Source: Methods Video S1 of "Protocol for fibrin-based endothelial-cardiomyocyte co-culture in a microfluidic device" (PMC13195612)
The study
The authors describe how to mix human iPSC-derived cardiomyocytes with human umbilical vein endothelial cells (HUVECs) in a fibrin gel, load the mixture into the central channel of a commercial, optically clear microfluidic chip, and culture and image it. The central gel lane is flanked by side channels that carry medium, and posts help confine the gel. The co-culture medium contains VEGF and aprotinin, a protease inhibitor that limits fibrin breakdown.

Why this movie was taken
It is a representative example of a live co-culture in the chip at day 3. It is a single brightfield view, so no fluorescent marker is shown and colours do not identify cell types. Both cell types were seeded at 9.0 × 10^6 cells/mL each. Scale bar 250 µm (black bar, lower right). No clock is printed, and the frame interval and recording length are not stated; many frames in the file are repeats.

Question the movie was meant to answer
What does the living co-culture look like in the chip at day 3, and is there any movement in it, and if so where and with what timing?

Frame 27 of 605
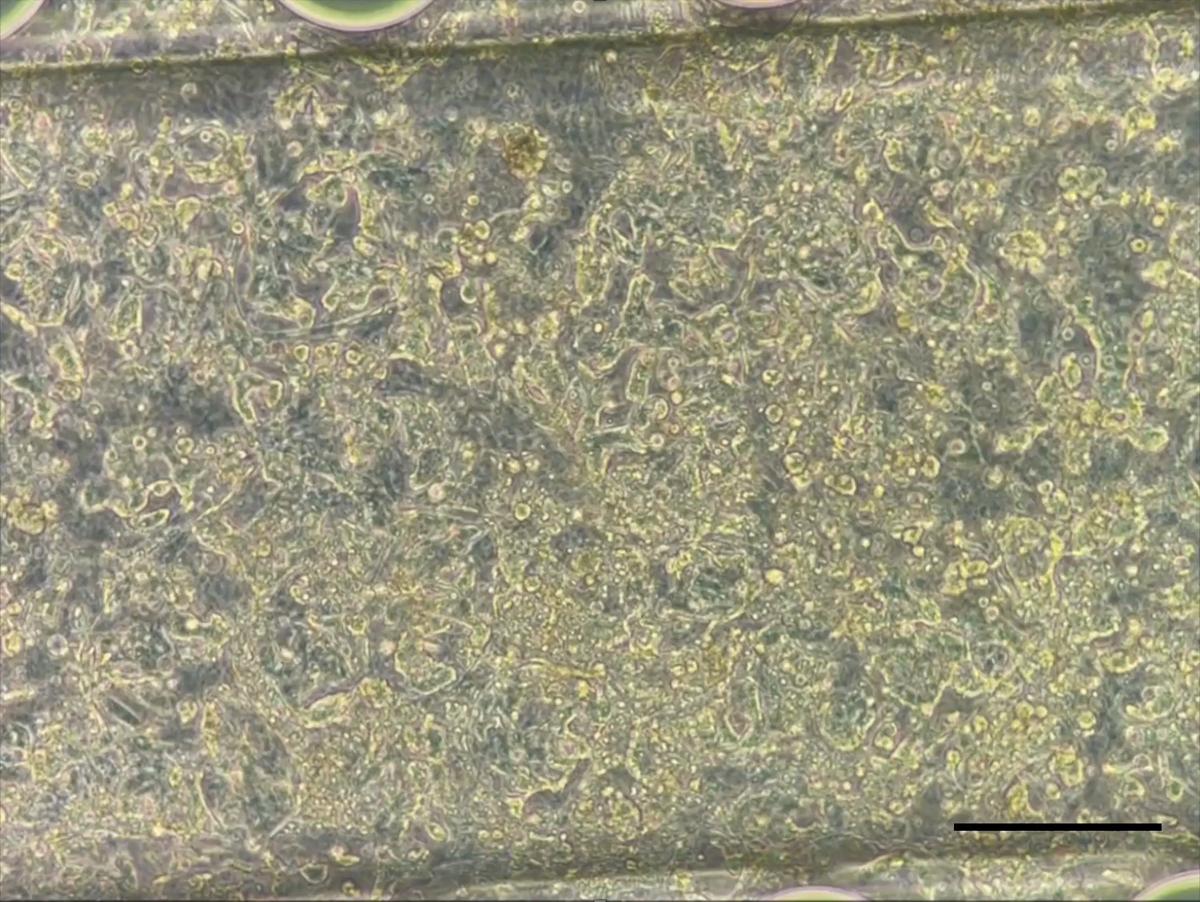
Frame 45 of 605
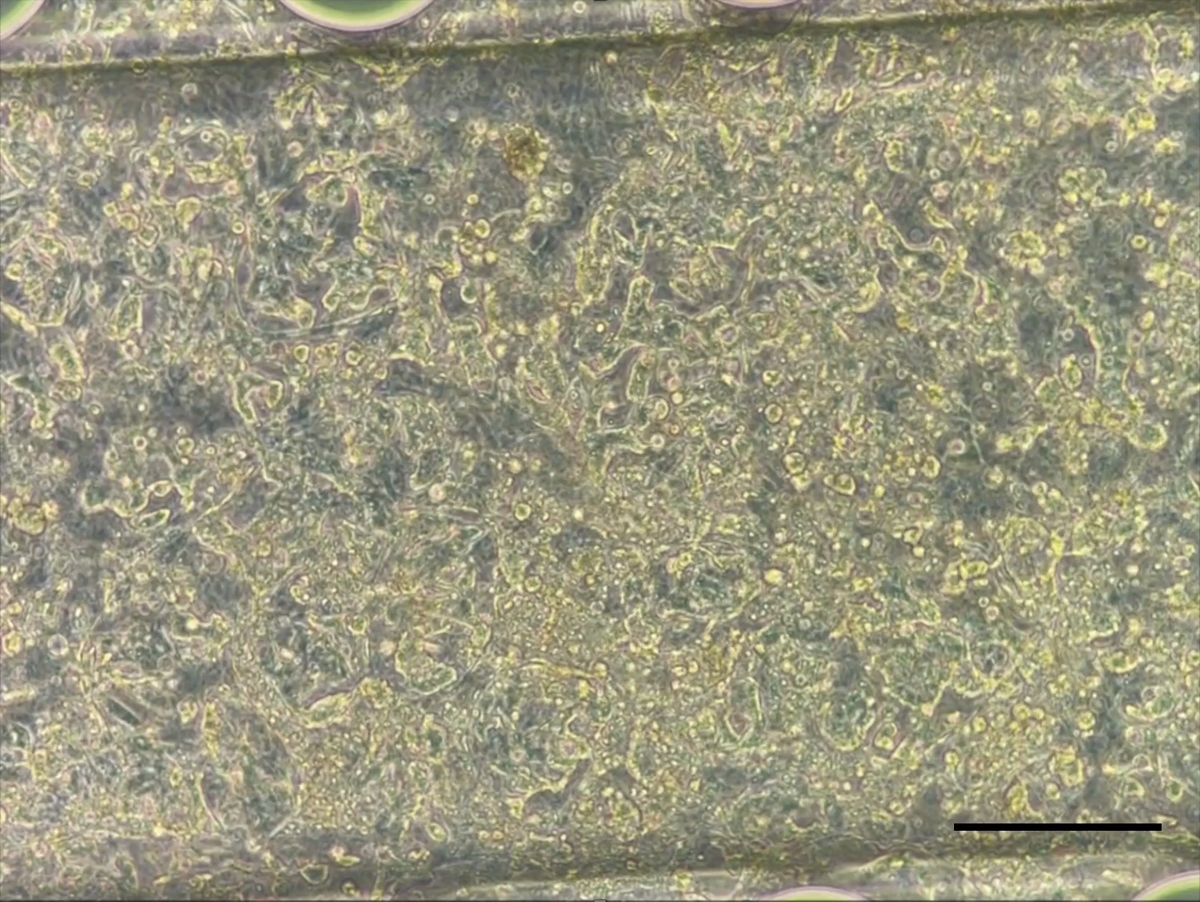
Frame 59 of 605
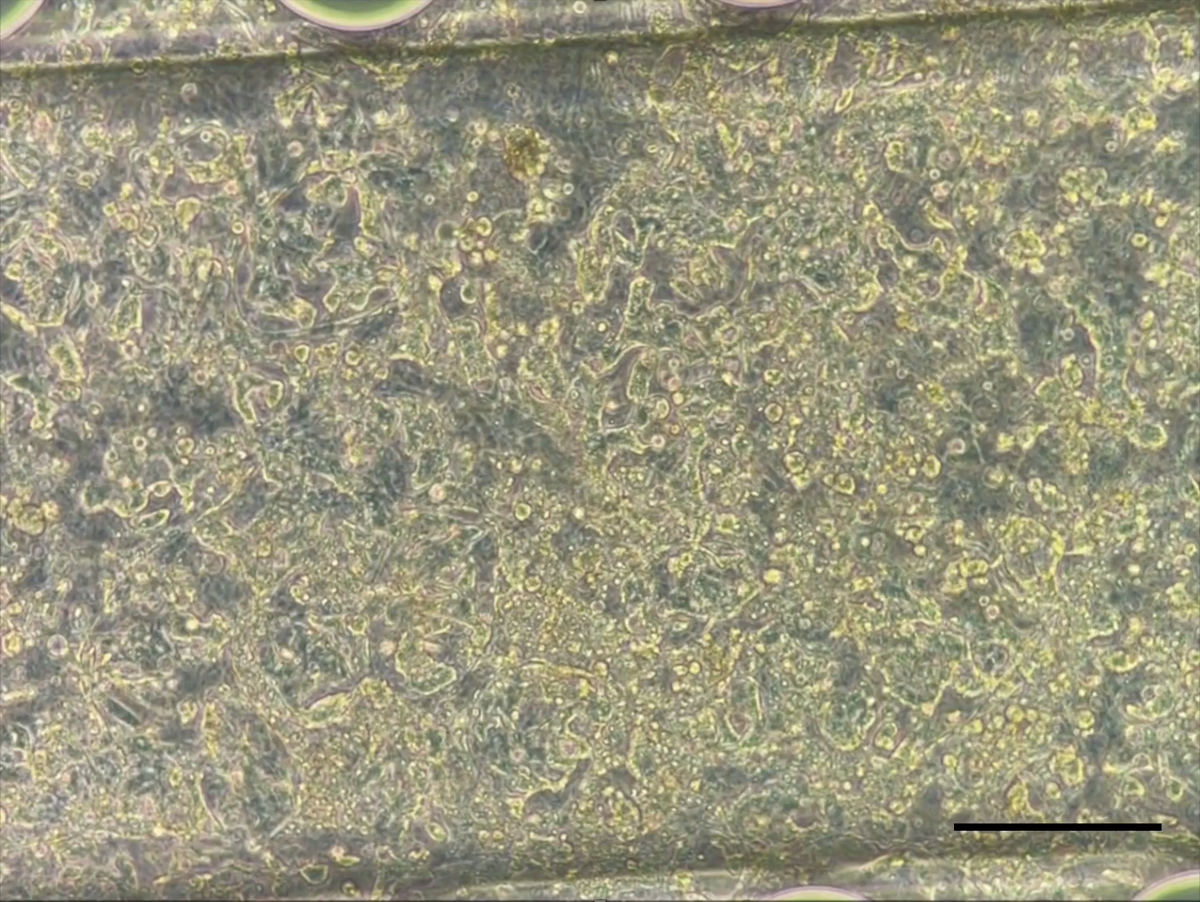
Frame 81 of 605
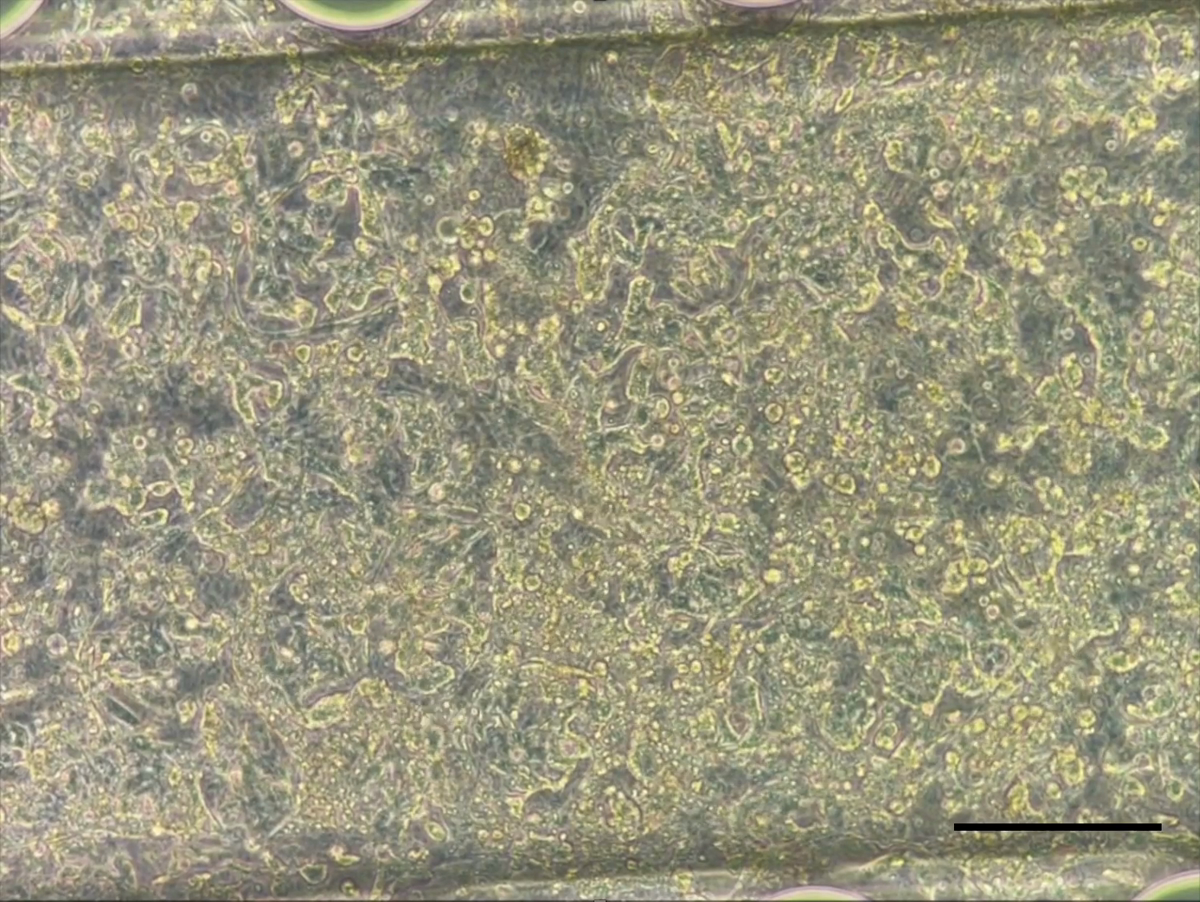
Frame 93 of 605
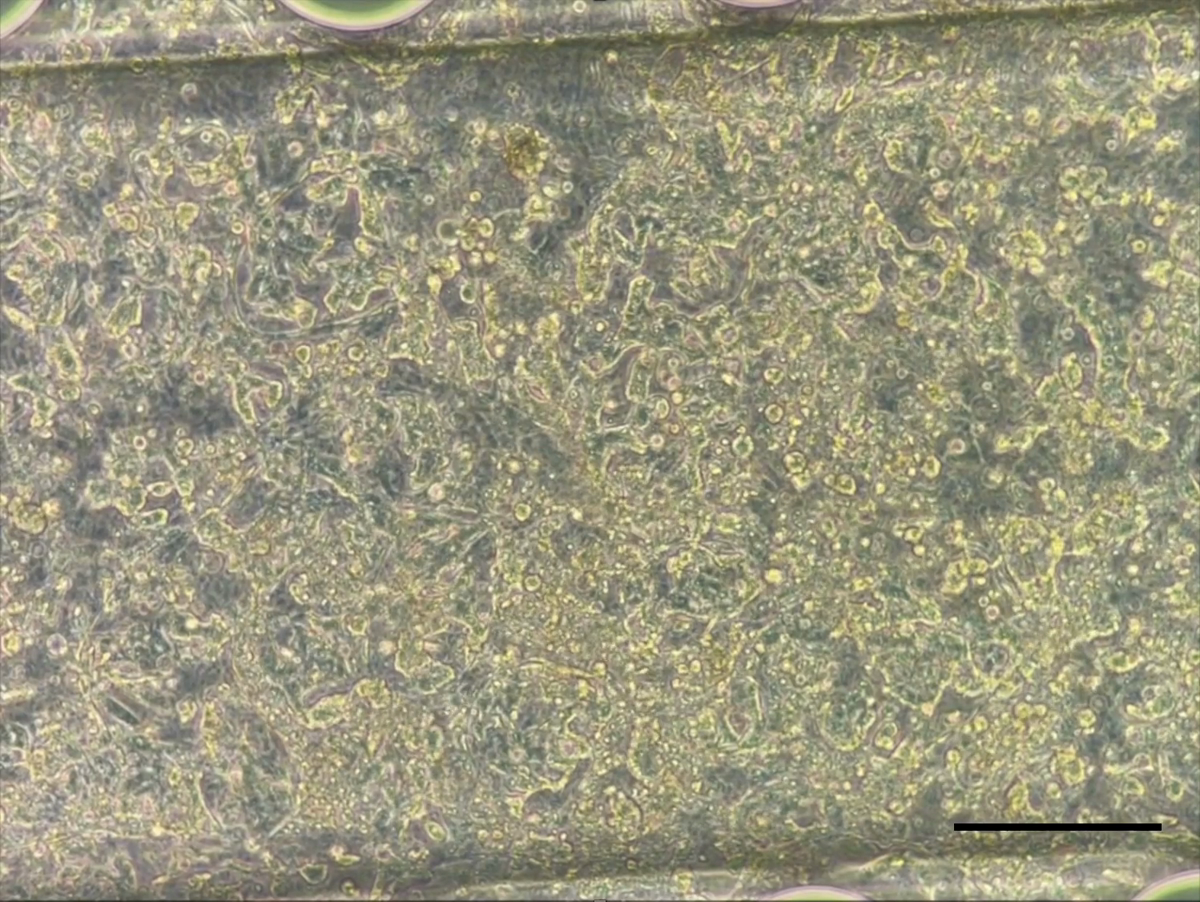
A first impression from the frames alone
One tissue, two contraction domains: the round-cell half shortens first and the elongated-cell half follows about 36 frames later. Displacement reported in notes 3-5 puts onset in the round-cell half at about frames 35-39 and its peak at 55-59. The elongated-cell half starts only at about 71-73, while the first is already relaxing. Cells within each domain start almost together, so the delay sits at the boundary and is not spread along the lane as in a smoothly slowing wave. The lag is longer than the first domain's whole shortening phase (about 20 frames), a comparison that needs no frame rate if file frames are evenly timed. iPSC-cardiomyocyte sheets usually conduct at centimetres per second, and a twitch usually takes tenths of a second to peak, so a lag this long across well under 1.5 mm is hard to explain by ordinary gap-junction conduction. Candidates are a weak junction or a bridge through endothelial cells, stretch-triggered firing of the second domain by the first, or two pacemakers. The shifts are about 1-3 µm and are not resolvable in the contact sheets. This corrects the summary, which wrongly said the round-cell half showed no comparable movement.

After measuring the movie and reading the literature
Beat crosses heart-cell gel in delayed steps
In one clip of a lab-grown mix of human heart and vessel cells, both recorded beats start in one large patch and reach the neighbouring patch only about 37-40 video frames later, stepping across borders instead of spreading smoothly.

What causes the delay was not tested: there is no voltage, calcium, drug or replicate chip, and only two beats in one field. What is seen is that both beats cross the gel as a staircase. After removing shared camera motion, I mapped when each small site reached half its contraction. In the first beat the large right and upper patch does so at frame 40, a narrow diagonal strip at 58 and the left patch at 78; in the second, at 490, 509 and 530. The claimed lag of about 36 frames is real (37, then 40) and recurs in a beat the first reader did not use. Sites classed on the first beat alone kept their class in the second at 2055 of 2216, and 91-94% did so under five analysis settings.

The description needs narrowing. There is a middle step, and it is the least reproducible (156 of 220 sites). A direct sharp border is found in only 11 and 12 of 31 rows in the two beats, mostly in the lower lane; elsewhere the change passes through the middle strip. Borders run diagonally and match the round-cell and elongated-cell halves only roughly. Late pockets lie along the bottom, and one near the scale bar shifts by about 20 frames between beats.

The method does not create this. In synthetic movies a simultaneous contraction comes back simultaneous and a smooth ramp comes back smooth. Repeated frames occur singly in the sampled series. The patches contract for similar times, so the left side is active in its own right.

The best account is weak coupling between patches of cardiomyocytes, fitting their broken-up layout in Figure 3. The interval near 450 frames is shared by all patches, but two beats cannot exclude independent pacemakers, and the changed lag and shifting pocket leave room for them. Stretch triggering is possible, yet pre-stretch was at most 0.3% and unclear in the second beat. An endothelial bridge cannot be tested without labels.

The nearest paper opened reports entrained iPSC heart tissue with delays near 90 ms without functional gap junctions; what remains new is the patch-to-patch staircase inside one vascularised gel. The delay may be longer, about 0.6 s at 60 frames per second, but the rate is unknown. The source paper's figures, all opened, and the passages read report no local timing. In this field, one whole-image contraction trace would merge separate patches and overstate contraction duration. Voltage or calcium imaging with contraction blocked would decide the cause.

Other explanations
1. Mechanical trigger or assistance (about 15%). For: followers start when the neighbour is near full shortening; in beat 1 the middle strip and left domain show mean stretch of up to 0.2-0.3% before firing; iPSC-CM spheroids can synchronise with only a mechanical link. Against: stretch is tiny, is present in the left domain from about frame 51, well before it fires at 73-77, and is unclear before beat 2; zoom contaminates mean strain.

2. Independent pacemakers with similar rates (about 17%). For: only two beats; lag drifts from 37 to 40; the lower-right pocket shifts by about 20 frames. Against: the three main domains keep order and phase to within 3 of 450 frames.

3. Nearly simultaneous excitation with local excitation-contraction differences or passive drag (about 5%). For: contraction order can depart from electrical order in iPSC-CM sheets. Against: large contiguous domains, full amplitude and similar width in the late one.

4. Artefact of camera warp, duplicates or analysis (about 2%). Against: synthetic controls, five parameter settings, second beat.

5. Smooth slow conduction across the lane (about 1%). Against: interiors nearly flat; a synthetic ramp is recovered as a ramp. A short slow zone within the middle strip is not excluded.

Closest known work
NEAREST: PMC12477673 (passages read): iPSC-CM tissues in rabbit heart entrained with 89±50 ms delay without functional gap junctions, more often when contraction is allowed. Same: weakly coupled iPSC-CM tissue follows a leader after a long delay. Differs: graft and host, calcium recording, shorter delay, no patch-to-patch staircase within one gel. What is left as new: the staircase of domains within a single endothelial-cardiomyocyte fibrin gel, in one field.

PMC3123623 (passages read): fibroblasts between cardiomyocytes raise delay from under 0.1 ms to 0.7-11 ms. Same: a non-myocyte bridge delays the beat. Differs: far shorter delays, fibroblasts, single cells.

PMC4585316 (passages read): mouse stem-cell myocyte strands conduct slowly (5.5 cm/s) and unevenly. Differs: continuous and much faster.

PMC8313529 (passages read): two iPSC-CM/fibroblast spheroids synchronise through a mechanical link. Differs: separate spheroids under compression.

PMC7511828 (passages read): contraction in iPSC-CM sheets starts at multiple sites during one electrical wave. Same: motion mapping over about 1.4 mm. Differs: synchronous sheet with 1-ms isochrones.

PMC11196475, PMC6131510 (passages read): endothelial/iPSC-CM hydrogels; passages show no activation maps.

PMC10362508 (vascularised cardiac microtissue in fibrin chip): seen in search only, not opened.

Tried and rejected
Wall-referenced affine correction left position-dependent warp. Raw 48-px traces were dominated by camera drift. The top-row null rose during beats because rows include tissue and filter halo; the quiet phase and synthetic warps replaced it. Mean area strain as a stretch test is contaminated by zoom and did not support a stretch trigger consistently. Hand-defined masks used timing, so their interval spreads are partly circular; replaced by beat-1-only classes scored on beat 2. The claim of one sharp border along the lane was narrowed: only 11-12 of 31 rows show it. Frame rate from duplicate frequency: not conclusive. Bottom-left late signal: rejected as warp-contaminated.

